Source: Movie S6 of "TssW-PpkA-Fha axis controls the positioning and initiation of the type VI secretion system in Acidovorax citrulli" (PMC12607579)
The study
The T6SS is a contractile, spear-like machine that bacteria use to attack neighbouring cells. The authors alter T6SS-cluster genes in A. citrulli strain AAC00-1, including those for the kinase PpkA, the protein TssW and the scaffold Fha, and examine T6SS assembly and killing of competitors.

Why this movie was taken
It is one of a set in which extra copies of these genes are expressed from plasmids; here the otherwise parental cells express both PpkA and TssW. Both markers are chromosomally encoded: sfGFP_TssL (green) labels the T6SS membrane complex and TssB_mCherry2 (red) labels the sheath. Live cells lie on an agarose pad and are imaged by wide-field fluorescence. From their appearance, the four panels, left to right, show the green and red merge, green over phase contrast, green alone and red alone. The clock runs from 0 to 300 s, one frame every 10 s. No scale bar is visible.

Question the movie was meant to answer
Where in the cells are the TssL and TssB signals, how many foci are there, and do they change over 5 min when PpkA and TssW are both expressed?

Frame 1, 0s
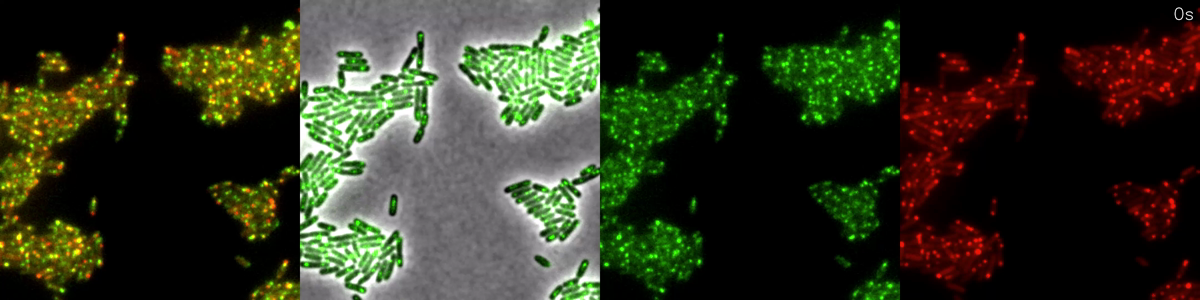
These *A. citrulli* rods, mostly packed side by side in microcolonies, carry a contractile weapon that each cell builds on its own envelope. In well-studied T6SSs, TssL and its partners form a membrane complex that docks a baseplate. TssB and TssC then polymerise from it into a sheath around an Hcp tube, whose contraction drives the tube and its effectors out, and ClpV recycles the sheath (PMC4632598). In other bacteria, PpkA-type kinases switch on assembly by phosphorylating partners such as Fha (PMC6082577); here, extra PpkA and TssW test whether their supply limits how many machines form and how often they turn over.

At the start the system is already widely assembled. Many cells hold one to several TssL foci above a fainter signal, probably TssL not yet clustered. TssB also forms bright foci over a diffuse, presumably unpolymerised cytoplasmic pool. Many TssB foci overlap or adjoin TssL foci, as expected of sheaths on membrane complexes, yet most TssL foci lack TssB at this moment and may be complexes between sheaths or awaiting one. Of two well-isolated cells, one already holds two TssB foci; the other shows only even, faint TssB, with TssL brighter at one pole. Most TssB signals are compact rather than cell-spanning rods, so they could be short, contracted or clustered sheaths; only later frames can show whether they turn over.

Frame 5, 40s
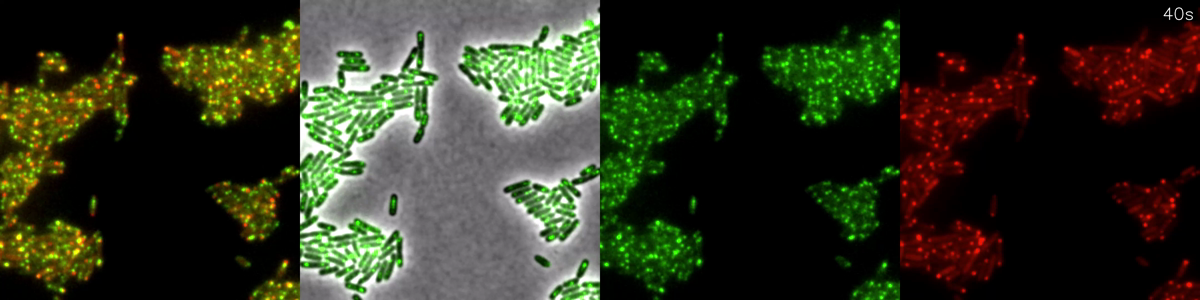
Over these 40 s the sheath component is changing quickly on membrane complexes that mostly stay put. In the small microcolony, nearly all TssL foci keep their positions, as expected of complexes anchored across the envelope. Many TssB foci in the packed cells instead appear, vanish or shift within 10 to 20 s, while others persist. The overall density of TssB foci stays similar and the diffuse pool remains, so gains and losses roughly balance.

Turnover is the likely reason: sheaths polymerise from the pool, contract and are dismantled, probably by ClpV, while their membrane complexes remain and might be reused. Contraction in *Vibrio cholerae* takes under 5 ms (PMC4632598), so 10 s sampling would miss firing itself. Detached sheaths drifting inside cells, or moving out of focus, could also contribute.

The isolated cell between the colonies alternates between one and two clear TssB foci. They sit at different points along the cell from frame to frame, so some are probably sheaths no longer anchored. Dense contact is therefore not strictly required for sheath foci to be present.

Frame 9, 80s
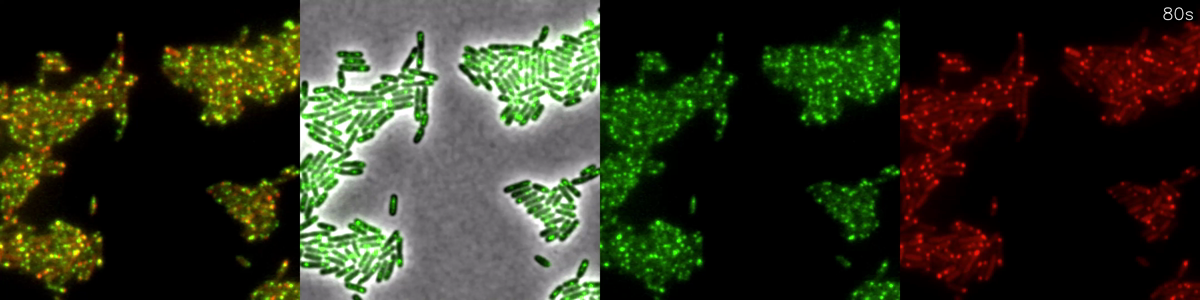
The cells keep cycling TssB between a soluble pool and sheath foci, and two cells in the left colony now show that exchange more directly. Both began with bright, even TssB along the cell body and no distinct focus. One gained a focus near its pole by 60 s, the other by 70 to 80 s, and the diffuse signal in each fell as the focus brightened. This supports the earlier idea that sheaths polymerise from the pool, although a long sheath condensing as it contracts could look similar at this resolution.

In a cell projecting from the colony edge, one focus became two by 60 s; by 80 s the inner one had dimmed while the polar one stayed bright. The small cluster above gained weaker foci beside persistent bright ones. A cell can thus hold more than one sheath focus, each with its own lifetime. TssL foci largely hold their places, so the rapid turnover still lies mainly in the sheath.

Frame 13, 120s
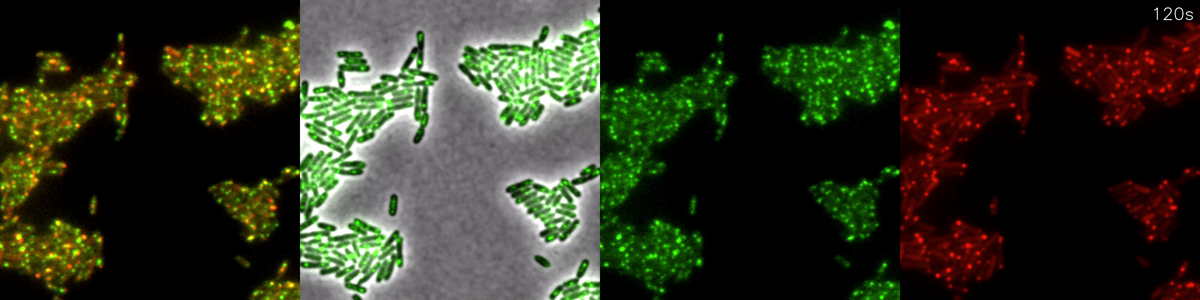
Sheath assembly and disassembly now appear side by side, closing the loop that earlier notes had seen mainly in the assembly direction. Along the edge of the left colony, one cell starts with bright, even TssB and no clear focus; by 90 s it has a focus near its pole and a dimmer body, and that focus lasts to 120 s. Its end-to-end neighbour does the reverse: a bright polar TssB focus at 80 s weakens by 100 to 110 s while the cell body brightens. The likely cause is a spent sheath being dismantled, probably by ClpV, so that its subunits rejoin the soluble pool, though firing itself is not seen.

Neighbours are thus out of phase, which fits an overall focus density that stays similar. Of two cells projecting nearby, one keeps its polar focus while the other's dims by 110 s. TssL foci remain largely in place. The isolated cell between the colonies now holds a single TssB focus near mid-cell, away from its brightest TssL, that dims by 120 s. It may be a lingering detached sheath, so it does not by itself show new assembly without contact.

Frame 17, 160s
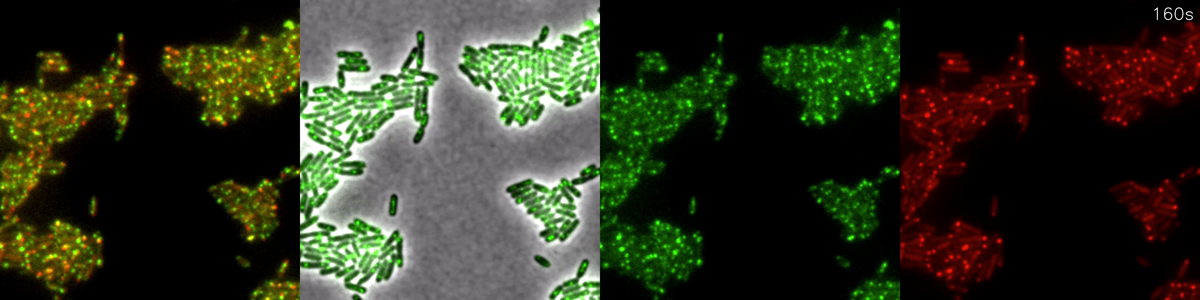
The cells keep taking sheaths down while their membrane complexes stay put. In the small cluster above the left colony, the lowest cell holds a polar TssB focus until 130 s. That focus already lies poleward of the cell's bright, fixed TssL focus, so it is probably a contracted sheath that has left its anchor. By 140 s it is weaker and farther inward, and by 160 s it has almost merged into a slightly brighter, even cell body. That fits dismantling, with subunits returning to the pool. The neighbouring cell's large focus becomes more compact but lasts throughout, so sheath lifetimes vary widely even between touching cells.

The projecting cell keeps its outer polar focus, though dimmer, and by 130 s shows another at its inner end, lasting to 160 s. A weak focus had faded there in the first minute, so that site may have been reused, though an abutting cell could own it. In the right colony the TssL pattern is nearly unchanged over these 40 s, consistent with membrane complexes outliving individual sheaths. In the isolated cell below that colony, TssL instead starts to gather at one pole from about 140 s, while its TssB stays even.

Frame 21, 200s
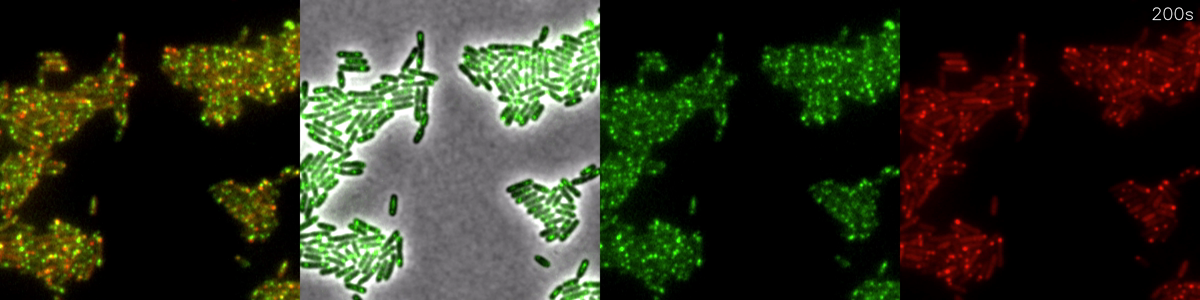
The cells now complete a full TssB cycle, and one rebuilds a sheath where it had one before. In the small cluster above the left colony, the lowest cell, whose focus had faded into its body by 160 s, stays nearly even until 180 s, gains a focus by 190 s and brightens it by 200 s as its body dims. The new focus starts on the fixed TssL focus that also carried TssB in the first minute. One membrane complex, or a tight group, thus probably serves twice, with pool subunits available within about 30 s. In *E. coli*, too, sheaths grow repeatedly from stable membrane complexes (PMC4632598).

Its neighbour goes the other way: its long-lived focus becomes a short streak at 190 s and spreads along a brighter body by 200 s, probably a spent sheath coming apart, though a new extended sheath could add to the streak.

The isolated cell below the right-hand colony assembles its first visible sheath. TssL at one pole is brightest at 170 to 190 s; TssB, even until 170 s, forms a focus on it at 180 s as the cell body dims. TssL clustering came first, with no neighbour touching. The other isolated cell loses its last TssB focus after 160 s. TssL foci in the right-hand colonies remain almost fixed.

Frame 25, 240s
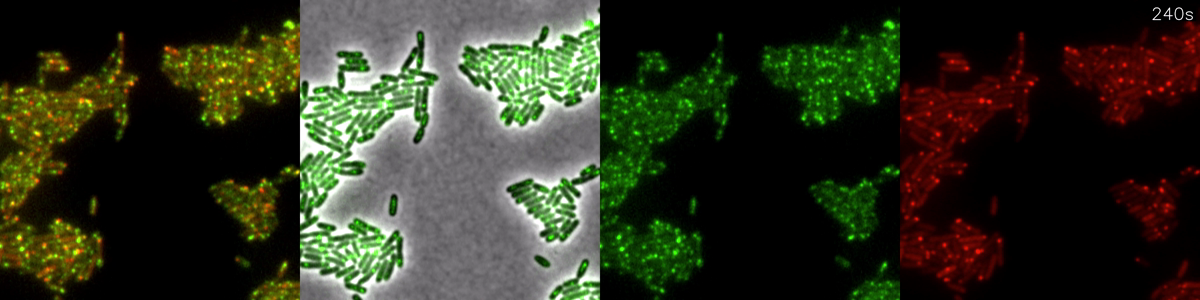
The cells keep turning over their sheaths, and two of them suggest how a sheath parts from its membrane complex. In the lower of the two cells projecting from the middle of the left colonies, a TssL focus that was bare until 190 s gains TssB at 200 s and carries it to 230 s. By 240 s the TssB focus lies closer to the pole, largely off a TssL focus that has not moved. In the cell at the upper edge of the colony below, a strong joint TssL and TssB focus holds from 200 to 230 s, then weakens and its TssB shifts slightly aside.

Both could be contracted sheaths coming off their anchors before dismantling by ClpV. Loss of one sheath and assembly of another nearby within the same 10 s would look alike.

In that lower colony, two bright TssL foci with little TssB stay fixed throughout, so a stable membrane complex does not always carry a visible sheath. The isolated cell between the colonies still has no distinct TssB focus. The one below the right-hand colony keeps its polar TssB focus while TssL beneath it fades by 220 to 230 s, so not every TssL cluster clearly outlasts its sheath.

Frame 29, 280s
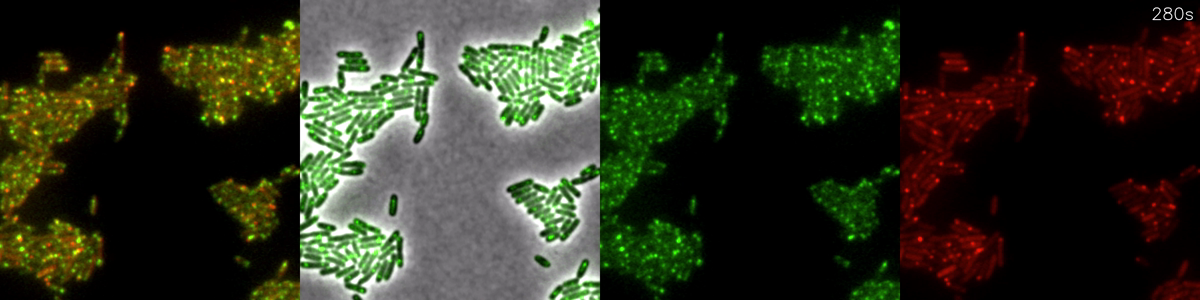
The cells again let a sheath leave its membrane complex while the complex stays behind. In the small right-hand colony, a compact TssB focus lies just inward of a bright TssL focus at 240 s, having overlapped it until 230 s. It spreads into a short streak by 250 to 260 s and is dim by 280 s, while TssL keeps its place, as expected of a detached sheath coming apart. The likely sequence is contraction, release and dismantling by ClpV, although firing falls between frames.

At the lower edge of the upper right colony, another TssL focus carries TssB until 270 s and is bare at 280 s, when a TssB focus lies to one side of it; that could be the same sheath displaced or a new one. A third case nearby is less clear: TssB moves slightly off its TssL focus at 250 to 270 s and dims, but is still visible beside it at 280 s.

Not all sheaths go together. In the small colony, another TssB focus stays on or close to its TssL focus throughout. The newly bare TssL complexes could accept another sheath, but neither has clearly done so yet.

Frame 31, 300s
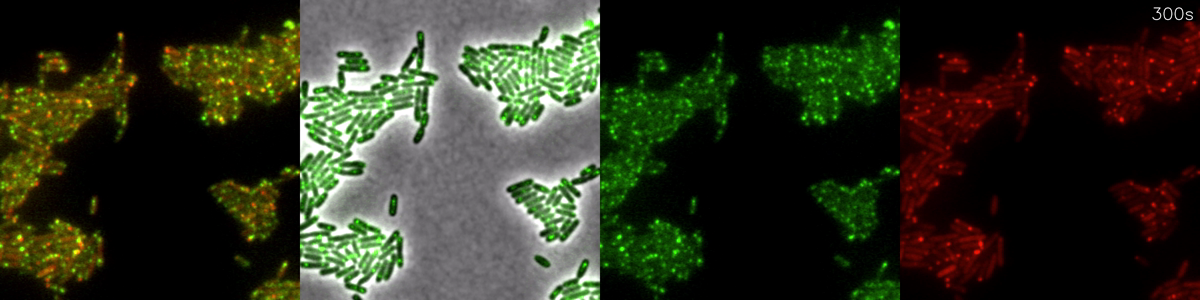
The cells are still cycling sheaths as the movie ends, with loss and assembly again side by side. In the small cluster above the left colony, the middle cell's weak TssB focus lies at one pole until 290 s and near mid-cell at 300 s while its body stays even. A detached sheath drifting, or one lost and another begun, would look alike. The cell above gains a polar focus by 290 s that brightens by 300 s. In the left colony, two bright foci weaken into elongated signal, while a pair of close foci separates and dims, perhaps as detached sheaths drift. In the small right-hand colony, TssB briefly covers the TssL focus left bare at 280 s but is off it again at 300 s.

TssL foci again barely move. Over 5 min, then, cells expressing PpkA and TssW keep several lasting membrane complexes and cycle sheaths asynchronously within tens of seconds. Countable TssB foci have meanwhile fallen by about a third, mostly after 160 s, while TssL foci are nearly as numerous, so late sheath loss outpaces assembly or bright foci become harder to detect. Whether the extra proteins raise focus number or turnover needs the parental control, and killing was not tested here.

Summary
*A. citrulli* cells expressing PpkA and TssW hold T6SS machines in which a lasting membrane complex (TssL) usually outlives the sheath (TssB) built on it. At 0 s most packed cells already carry TssL foci, and many carry TssB foci over a diffuse pool. From 40 s, TssB foci appear, fade or shift within tens of seconds while most TssL foci stay put. Cells with even TssB gain a focus as their body dims (60 to 90 s). Others lose a focus as the body brightens (100 to 160 s). One cell does both between 130 and 200 s, and its new focus starts on the same TssL focus that carried TssB in the first minute. TssB also moves off a fixed TssL focus in single cells at 230 to 240 s. The likely cycle is polymerisation, contraction, release and dismantling, probably by ClpV as in other T6SSs; firing was not resolved. Neighbours cycle out of phase. An isolated cell gathers TssL at one pole from about 140 s and puts TssB on it at 180 s. TssB focus number is nearly steady to about 120 s, then declines to roughly two thirds of its start.

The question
The movie answers most of this. Location: TssL forms foci along the cell margins and poles over a fainter signal. TssB forms compact foci, many on or beside TssL and others apart, over a diffuse pool; at any moment about a quarter of TssL foci carry TssB. Number: automated counts give about 260 TssL and 195 TssB foci at 0 s and 250 and 135 at 300 s, or roughly 1.6 TssL and 1.2 falling to 0.8 TssB foci per cell if the field holds about 160 cells; packing makes these approximate. Change: 92% of TssL foci but only 62% of TssB foci are found in place 10 s later. In the empty-plasmid movie, foci per colony area (TssL slightly lower, TssB about the same) and 10 s persistence (90% and 64%) are similar. These single fields therefore show no clear rise in TssB focus number or turnover with PpkA and TssW, though display scaling and crowding may differ.

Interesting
1. At any moment most TssL foci lack a visible sheath, yet over 5 min about 84% have TssB within their reach at least once, against about 46% of random positions. Most bare complexes may thus be between sheaths rather than permanently idle, with a step after TssL clustering limiting assembly. I am confident of the pattern, moderately of reuse, and not of the cause. Labelling a baseplate protein and tracking single TssL foci would test it.

2. TssB foci fall by about a third, while the diffuse TssB signal drops only about 10% and TssL foci stay numerous. Sheath loss may exceed assembly, perhaps from light stress or falling energy. The empty-plasmid and wild-type movies lose about 31% and 26% of their TssB foci, so this is not specific to PpkA and TssW. Confidence is high for the decline and low for its cause; bleaching and focus drift could contribute. Fewer exposures and z-stacks would test this.

3. Touching cells cycle out of phase, and an untouched cell builds a sheath focus on newly gathered TssL. Assembly can therefore start cell-autonomously, whatever contact adds. That cell's polar TssL then fades while TssB remains, unlike the stable complexes elsewhere. Confidence is good for contact-free assembly but low for contact's effect on rate, given two isolated cells. Faster imaging of sparse and packed cells, with correlation between neighbours, would test it.

